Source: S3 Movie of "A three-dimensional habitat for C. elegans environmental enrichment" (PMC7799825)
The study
The authors slice apples (about 3 mm thick), remove the cells with SDS, sterilise what is left, and seed the porous cellulose scaffold with E. coli OP50-GFP as food. They rear wild-type N2 C. elegans on it for many generations and study the worms' behaviour there and on standard flat agar plates.

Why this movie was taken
It is part of the description of how worms in the dauer stage (a thin, developmentally arrested alternative stage) behave on the scaffold. Scaffold plates were kept at 20°C for 21 days for the dauer counts; the age of the animal in this clip is not stated. It is a single greyscale view, apparently transmitted light, with no fluorescent marker shown. The irregular, partly out-of-focus background is presumably scaffold material; nothing is labelled. There are 56 frames of 688 x 516 pixels; frame interval, magnification and scale are not given, and no clock or scale bar is visible.

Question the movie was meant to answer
How does a dauer position and move its body relative to the scaffold, and does this change during the clip?

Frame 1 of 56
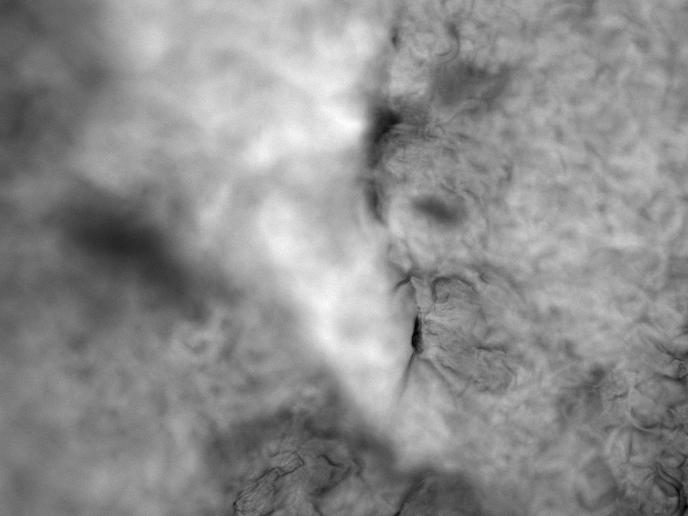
A dauer is a C. elegans larva that has left the normal route to adulthood, usually because of crowding pheromone, scarce food or heat. Insulin and TGF-beta signalling fall, development halts, the mouth is sealed, and the animal lives on stored fat inside a thin body wrapped in a tough cuticle. It can lie still for long periods yet move quickly when stimulated. In other work, dauers on rough or projecting surfaces nictate: they anchor the tail, lift the body and wave the head, a behaviour that needs the IL2 sensory neurons and probably helps them catch a ride on a passing carrier. Flat agar offers little to climb, whereas decellularised apple offers walls, pores and edges, so the movie asks how a dauer uses that relief.

The cellulose scaffold here forms a ragged margin beside a brighter, more open gap, with wrinkled wall remnants sharp in places and blurred in others, so the habitat has real depth. Several worms probably share it. A tapering, double-edged body bends among the walls at the lower corner and is clearly a nematode; a fainter curved body near the upper margin is probably another; and a short, dark hook juts from the rim into the gap, either a third worm or a wall fragment. Their stage cannot be read from outline alone, and a single frame cannot show movement, so nictation remains only a possibility.

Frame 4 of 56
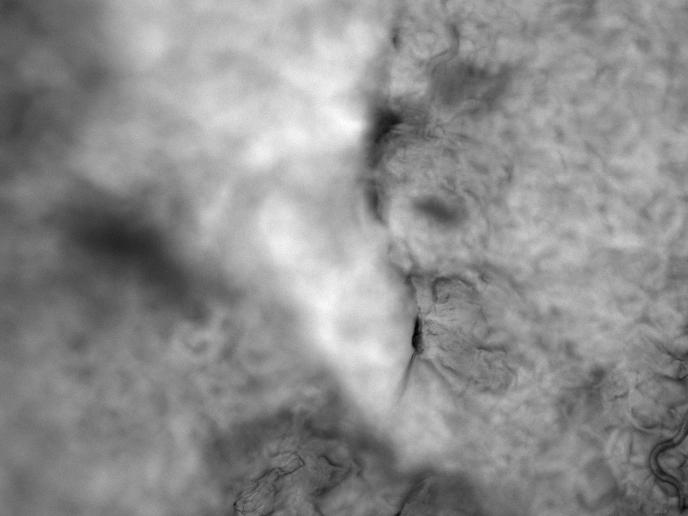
At least two thin worms are active on the scaffold, and they use it differently. At the edge of the gap, a slender body changes shape in every frame: a short hook into the open space, then an arc bowed out along the wall, a hook again, and by now almost nothing visible. The scaffold around it stays still, so this is an animal moving and not wall. Repeated swinging from an edge fits a dauer nictating, but I cannot see an anchored tail or a lifted body, so probing or crawling in and out of focus remains possible.

Another worm, of uncertain stage, crawls along the wrinkled walls at the lower corner: its leading end moves ahead frame by frame and reaches the edge of view, while the body behind follows through the same S. In C. elegans, such bends come from cholinergic neurons contracting muscle on one side while GABA neurons relax the other. A thin curved body near the upper margin also shifts, probably a third worm.

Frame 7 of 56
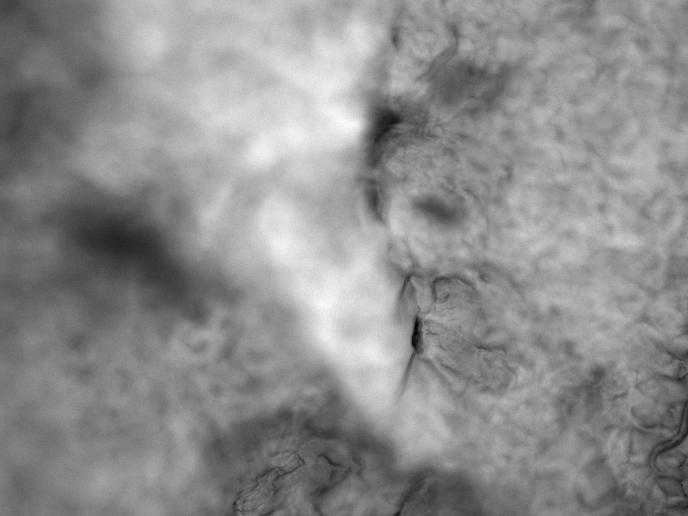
The worm at the gap edge keeps swinging one part of its body while another stays in place, which makes a local hold on the wall more likely. After almost vanishing, it reappears as a short piece reaching into the gap, bows back along the wall, then moves slightly outward again with its far part blurred. All three postures start from the same spot on the rim, so the animal is not simply crawling past. The blurring suggests that it also moves in depth. C. elegans can do this at the head, where separately innervated muscle quadrants allow bending in any direction, whereas the rest of the body bends mainly dorsoventrally. This fits nictation, but the tail and its attachment are still not visible, so probing from a pore remains possible.

The thin body near the upper margin lengthens toward the rim, supporting a third worm. The worm at the lower corner is plainly crawling: its bends stay at the same places on the walls while the body slides through them, and its tapered rear now follows along that track.

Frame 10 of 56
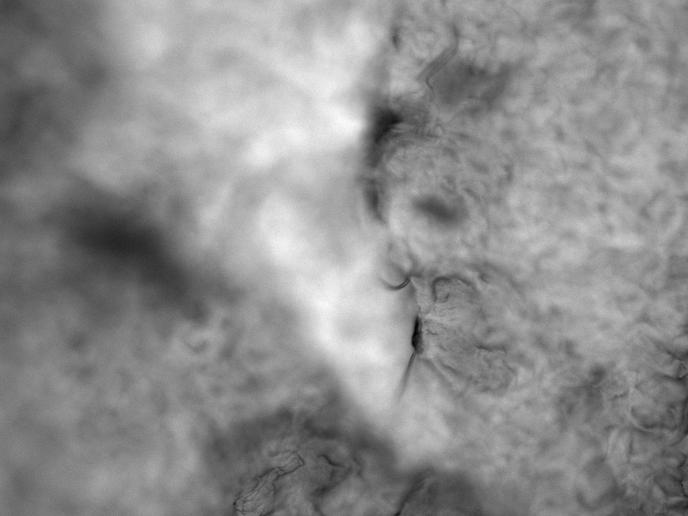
The worm at the gap edge keeps waving its free part from a fixed base, switching between bent and nearly straight. It curls outward into the gap, extends as a sharp, straight rod slanting away from the rim, then bends back into a tight hook, all from the same point. A nematode body is pressurised fluid inside a tough cuticle, so shortening muscle along one side curls it, while relaxing or balancing the two sides probably lets it spring straight. Because the free part returns to full bends without the base advancing, this looks more like waving than crawling, strengthening the case for nictation. Which end is free, and whether it is clear of any water film, still cannot be seen.

The crawling worm at the lower corner has almost passed out of view: its tapered rear slips through the bend the rest of the body used and on past the side of the field, so it has crawled away, not sunk among the walls. The upper worm extends slightly and bends at its leading end, more like slow crawling than waving.

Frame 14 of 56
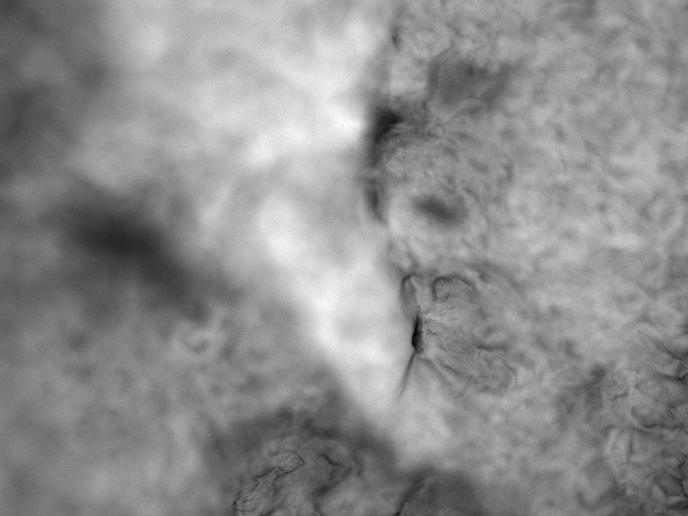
The worm at the gap edge now sweeps its free part through a wide range of directions from the same hold on the rim. It opens from the hook into a reach across the gap, nearly vanishes except for a stub at its base, returns as an almost straight body stretched far into the gap with its end blurred, and then folds back against the wall. The stub suggests that the body swung steeply out of the focal plane, although brief withdrawal into a pore is possible. Such three-dimensional sweeps from a fixed base strengthen the case for nictation. In other work, IL2 neurons, whose dendrites branch extensively in dauers, drive this waving; their activity here is inferred, and the dauer stage and tail hold remain unconfirmed.

The upper worm slides and straightens its kink, staying close to the scaffold, which fits crawling. The straight strand below the waving worm stays still, so it is probably cellulose, or a resting worm.

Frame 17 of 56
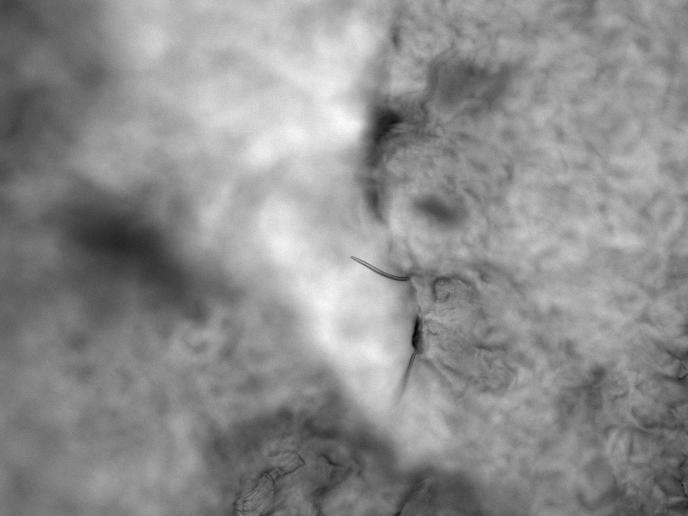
The waving worm goes on scanning the space around its perch, taking its free part from folded down against the wall, out across the gap, steeply up along the rim, and then partly back out again, while its base stays at the same spot. Between the upward reach and the current posture it stays gently curved and changes direction mostly near the hold. Muscle close to the base is therefore probably aiming a fairly stiff free part, whereas a crawling worm would send a bending wave along its body and advance.

The far end is blurred in the first outward reach and then sharp right to its tapered tip, so the worm has brought its free part into the focal plane. Its slender, smooth outline fits a dauer but does not establish the stage. Repeated reaching without progress further favours nictation over crawling, though the hidden anchored end could still be gripped inside a pore. The upper worm and the straight strand show no clear change.

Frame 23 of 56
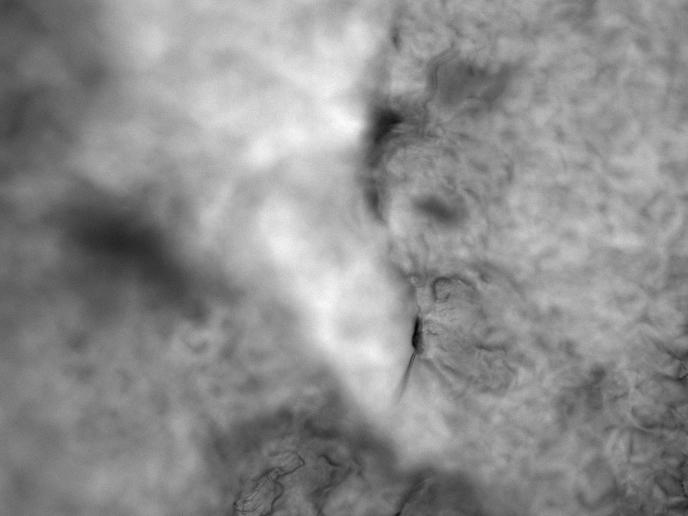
The waving worm carries its reach right round the perch and then brings its body over onto the scaffold side. From the gap it swings up along the rim, curls over the cellulose, and shortens for two frames to a stub with a sharp base and blurred far end. In the last two frames the stub gives way to a faint shaft that still rises beside the hold and by now arches over toward the scaffold, with a small loop where the base was.

The shortening therefore fits a body tipping steeply out of the focal plane and coming down on the other side. Withdrawal into a pore is unlikely, because the body lengthens away from the hold rather than into it. In other work, nictating dauers raise the front of the body and move it in circles (PMC8607169), and this swing from the gap to the opposite side fits that. Whether it is one more sweep or the start of leaving cannot yet be told. The strand below stays in place. Across the gap, another thin body slides along a fold on a separate piece of scaffold, probably another worm crawling.

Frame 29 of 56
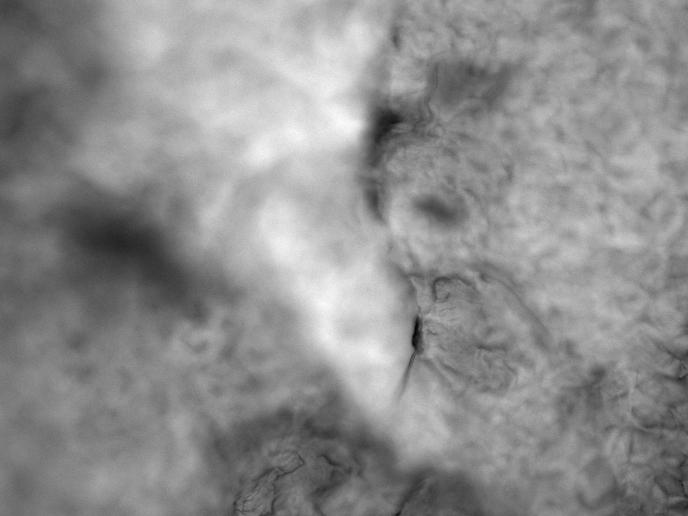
The waving worm leaves its perch and crawls off over the scaffold, with its free end leading. The body that arched over at frame 23 lays its far end down on the cellulose, its rear comes away from the rim within about two frames, and from then on the whole slender, double-edged body moves away along a curved path. It is never lost between waving and leaving, so this is the same animal, and it has let go.

The departure also says which end did what. The end held at the rim is now the one trailing. Because C. elegans mostly travels head first, the free end was probably the head and the held end the tail, the arrangement reported for nictation, in which dauers stand on their tails and wave the body (PMC10899629). The front gains roughly a quarter of the visible body length in each frame while the rear keeps pace, so this is steady travel and not another sweep about a fixed base. Its sharpness varies along the way, probably because it follows the relief of the cellulose.

The upper worm slides a little toward the rim, losing length at its far end as it gains it near the rim.

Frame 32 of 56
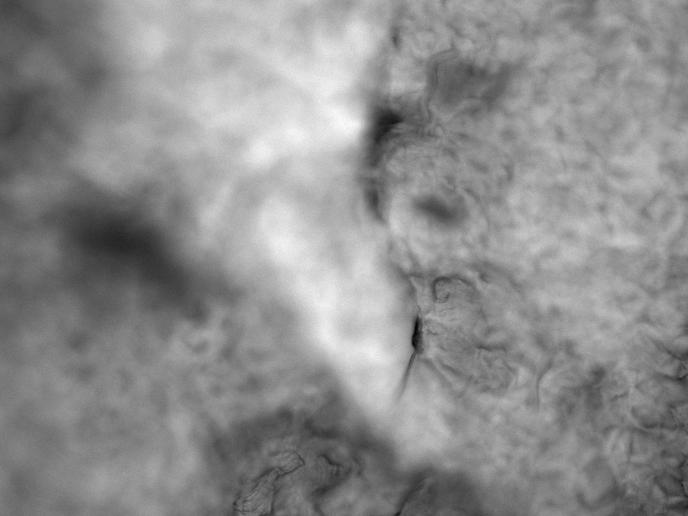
The former waving worm keeps crawling away from its perch. Its front presses on with little change of course for a frame, then turns sharply, and by now the body leads through that turn into a short, bent stretch beyond, while the straighter part nearer the perch fades as the rear is drawn along. A body following its own curved path is what forward crawling produces: in C. elegans, command neurons such as AVB drive B-type motor neurons, and the bends push against the surface. A waving worm would instead sweep sideways about its base. The bent stretch is continuous with the earlier body, so it need not be another animal.

What made the worm turn cannot be seen; a wall in its way or a spontaneous change of heading are both possible. The upper worm also becomes active: its upper part, away from the gap, now shows clearly where only its straighter part showed before. It has probably begun to slide back along its own track, although some of the change could be a lift into the focal plane.

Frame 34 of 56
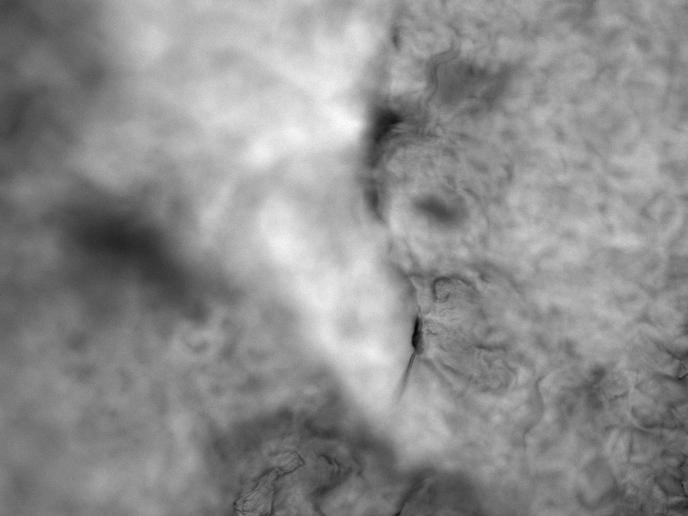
The worm from the perch is crawling steadily, now as a slender S. Its front adds a new, opposite bend in these two frames while the rear leaves the earlier turn, and the first bend stays at nearly the same spot on the cellulose as the body passes through it. A body threading through a fixed bend is typical of *C. elegans* undulation: a wave of dorsoventral contraction travels from head to tail, so each segment follows the one ahead and pushes sideways against the surface. Stretch-sensitive B-type motor neurons probably help pass the bend backward.

The visible length stays much the same, as expected of a whole animal travelling rather than a body tilting into the focal plane. No waving resumes at the perch, so scanning has given way to travel. The upper worm draws its lower part back from the rim as its upper end lengthens, so it too is sliding along its own bends, in the direction opposite to its earlier advance.

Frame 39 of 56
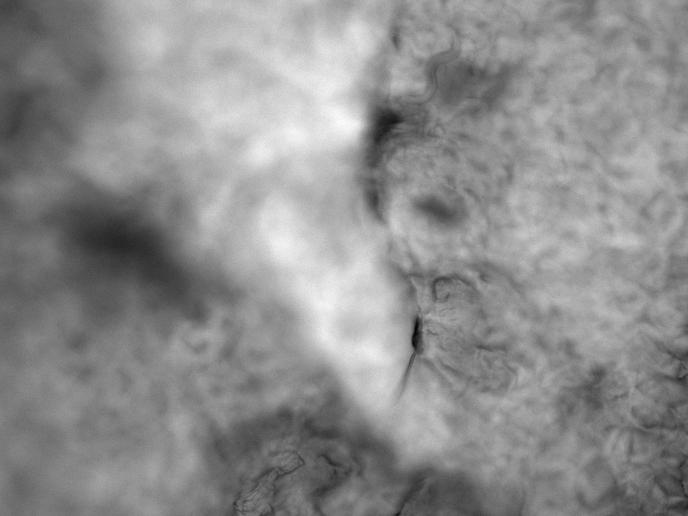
The worm that crawled from the perch travels out of the field. Its front passes beyond the lower edge of view first, and then the rest of the body follows along the same course, shortening until only the rear remains and that too is almost gone by the end. A trailing end drawn along the body's own track is continued undulation, and it rules out a body still held at the rim. The worm kept nearly the same pace from the perch to the edge of view, about a quarter of its length per frame, so it did not stop to wave again on the way. The animal has left the view; it has not sunk between the walls. The perch stays empty.

The upper worm still works in place. It shows a double-edged S, and its lower end hooks sideways and then reaches toward the rim. A short sideways swing at one end looks like a head probing the cellulose, although which end is the head is not seen. The strand below the perch remains still, as cellulose would, though so would a motionless worm.

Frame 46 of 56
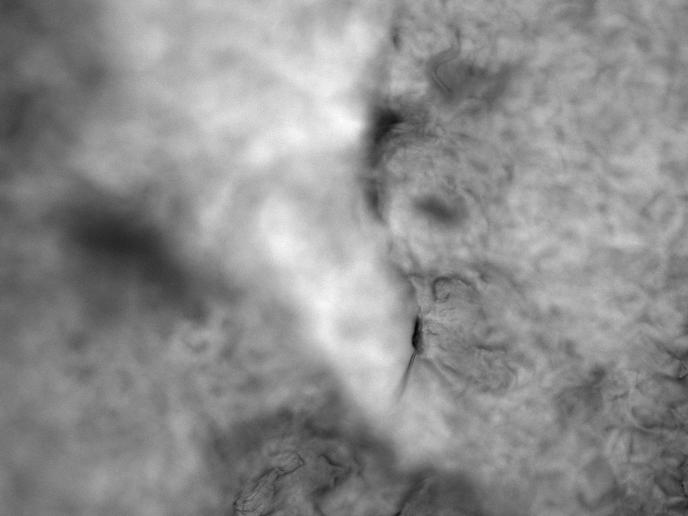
The upper worm, now the clearest animal in motion, backs away from the rim and then sets off on a new course. The part that reached toward the rim is drawn in, and the upper end gains length away from the rim, so the body is sliding back through its own bends. Its lower end then curls the opposite way and by now extends away from the rim along a path it had not used.

Backing up and starting again in another direction is a common way for C. elegans to reorient. It fits best if the lower end is the head, which is likely because that end led the earlier advance and does the hooking and curling. In other work, A-type motor neurons under AVA control drive backward movement (PMC5780044). A tilt in depth could hide some of the lost stretch, but it would not so readily lengthen the other end at the same time.

No worm returns to the perch. The strand below it remains still.

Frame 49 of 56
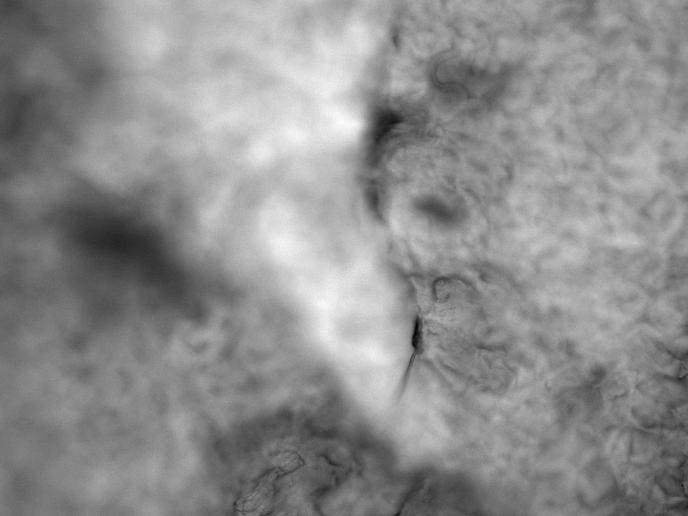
The upper worm carries on along its new course, sliding through its own curved body. Its lower part lengthens over these frames and adds a second, opposite bend farther from the rim, while its upper end shortens and fades and the bend between them stays nearly in place. The focus does not change, so gain at one end with loss at the other is real movement: undulatory crawling with the lower end leading.

This reverses the backward slide of the previous frames. If the lower end is the head, as its probing suggests, the worm has switched from the backward to the forward command circuit and is now travelling forward in a new direction. The head itself is not resolved, so that part is a guess. What the turn achieves is also unknown; it may take the worm round an obstacle at the rim.

The old perch stays empty and the strand below it does not move, so the waving has not resumed.

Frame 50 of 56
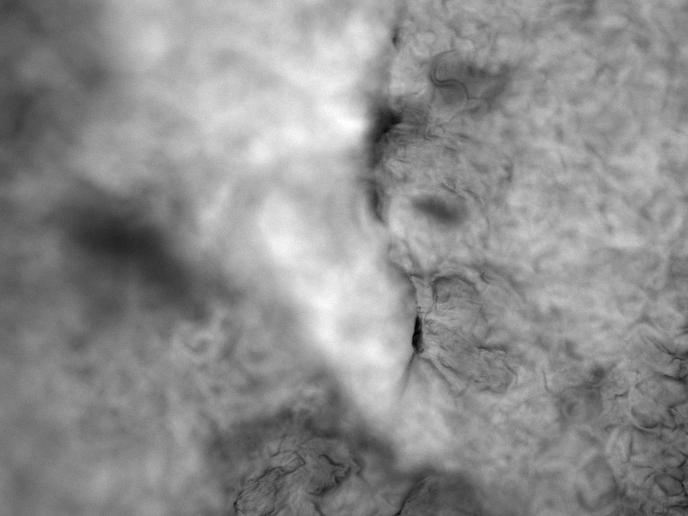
The worms show no clear new behaviour over this single step. The focal plane has shifted, because cellulose folds in the lower scaffold sharpen together while the strand below the old perch blurs, so the strand's fading is not evidence that it moved.

The upper worm remains in nearly the same place as a slender S, now more distinct. Its upper part is clearer because of the refocus, yet it ends short of where the body had reached a few frames earlier. That agrees with the worm having slid toward its lower end up to frame 49. Any small slide over this one step cannot be separated from the refocus.

The refocus also brings other depths of the scaffold into view, and no waving body appears at the perch, as expected after the worm there crawled off. The strand projects at the depth where the waving was sharp and loses focus as the scaffold surface gains it, so it stands clear of that surface.

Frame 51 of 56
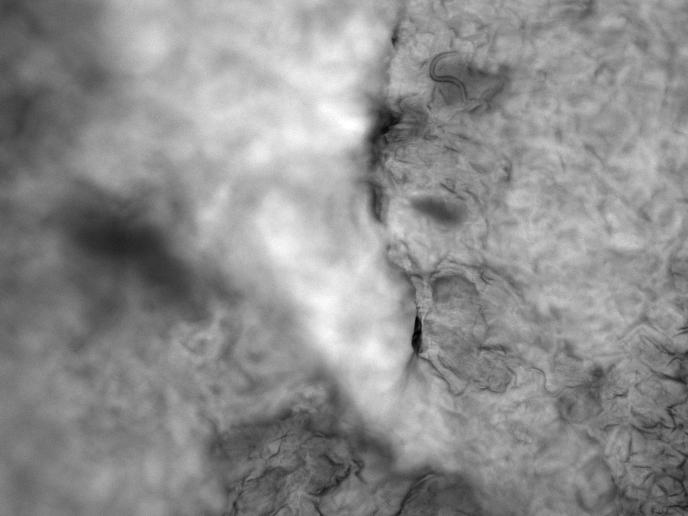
The upper worm holds its S-bend against the cellulose, with no clear travel over this step. The focus has moved further, and the worm is now sharp along most of its visible length, with two smooth edges and the same bends in the same places as in frame 50. The sharpening is optical; the posture is the one it had already reached by crawling. Holding a bend probably means that muscle on the inner side of each curve stays partly contracted, or that the walls brace the body; a pause between crawling bouts would look the same. In other work, the RIS neuron can stop locomotion while the body keeps its posture through sustained muscle tone (PMC6736843), but nothing here reports its activity. The slender outline fits a dauer, but the mouth and the cuticle ridges (alae) that would confirm it are not resolved.

The perch remains empty at this new depth too, so waving has not visibly resumed. The strand below it has nearly faded as the folds around it sharpen, which fits a change of focus rather than a worm leaving.

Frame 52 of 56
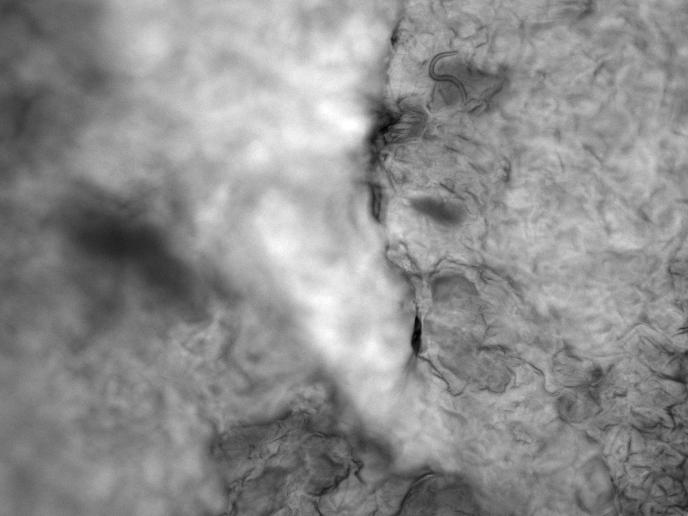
The upper worm still holds its S against the cellulose, with no clear travel over this step. Both its bends and its visible ends keep their places while the focus moves again, sharpening the wall folds along the rim. Staying put over the last few frames fits a pause better than steady crawling, since a travelling wave would have carried the body through its bends or shifted them. Dauers in other work often lie still until stimulated, which probably spares their fat reserve, but so short a stretch at an unknown frame rate cannot show true quiescence.

On the rim of the gap, a short, dark, double-edged piece becomes crisper without changing position or swinging into the open space. It is more likely a folded wall remnant coming into focus than a worm returning, although a resting body lying along the wall could look similar. No waving is visible at this depth either.

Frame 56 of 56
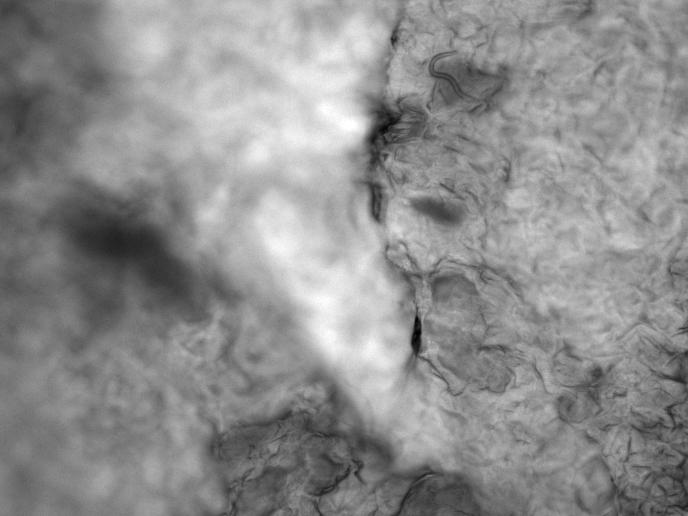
The upper worm stays at its site to the end of the clip and makes one small adjustment. Its upper hook keeps its place on the cellulose, while the lower stretch straightens and swings slightly sideways, mostly in the first two steps, and then nearly stops. The surrounding folds stay equally sharp, so this is real movement, either a local relaxation of muscle or a slight probing of the lower end. No bending wave carries the body away, so this still looks like a pause, too short to call quiescence.

The double-edged piece on the rim does not move, further favouring a wall fold over a returning worm, and the perch remains empty.

Over the whole clip, one slender worm held the scaffold edge and swept its free part through the gap in three dimensions, then swung over onto the scaffold, let go, and crawled out of view with its free end leading. That sequence fits nictation followed by travel, and shows how a rim may offer a perch that flat agar lacks. The head and tail themselves, and the dauer stage, remain unresolved.

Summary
Dauer larvae are arrested, non-feeding *C. elegans* built to survive and disperse; nictation in other work means anchoring the tail and waving the raised body, a behaviour that depends on IL2 neurons. Here several slender worms shared the cellulose scaffold but behaved differently. From frames 1 to 21, one at the gap edge held one spot while its free part, roughly two thirds of its length, curled, straightened and swept across the gap, up the rim and in depth, without advancing. At frames 22 to 25 it arched over onto the scaffold and released the rim. It then crawled away at a nearly steady pace, about a quarter of its length per frame, its body following its own bends, and left the view by about frame 39. This is typical of undulatory crawling, in which dorsoventral muscle waves push against the surface. A longer worm at the lower corner, of uncertain stage, crawled across and out of view by about frame 10. The upper worm crawled toward the rim, backed away from about frame 32, set off on a new course by frame 49, and then largely held its S. The sharpening of its outline from frame 50 came from refocusing.

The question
The movie answers this for one worm. It used the rim as a perch, keeping its base against the wall while its free part moved in three dimensions through open space (frames 1 to 21; the outward reaches around frames 9 to 19 are strongest). Its behaviour then changed: it came down on the scaffold, let go and crawled off, with the body traceable throughout and no return by frame 56. The first phase fits nictation and resembles the fixed-base waving in the same study's clip of nictating dauers; the second is travel. The free end led the departure, so it was probably the head, and the held end the tail. How the tail grips, and the dauer stage, are not shown. Without a frame interval, true durations and speeds remain unknown.

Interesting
1. Bending was concentrated near the hold while the free part stayed gently curved (frames 14 to 17). Waving may use a different muscle pattern from crawling, with the base aiming a stiff body. I am moderately sure of the posture, unsure of the mechanism. Multi-plane imaging with muscle calcium reporters, and IL2 ablation, could test it.

2. Waving gave way to departure without visible contact with another animal, and the last sweep itself carried the worm onto the scaffold. The worm may alternate between waiting for a carrier and searching for another perch, the sweep may simply have touched a surface that invited crawling, or something unseen may have triggered it. I am confident of the switch, not of its cause. Tracking single fluorescent dauers for longer, with and without airflow or touch, would help.

3. The straight strand projecting from the rim below the perch kept its direction until refocusing blurred it (frames 1 to 49). It may be cellulose, but a motionless dauer standing out from the wall is a real possibility, since the same study describes immobile as well as waving nictating dauers. Stillness alone cannot decide. A cellulose stain with a worm body marker, or gentle touch, would distinguish them.

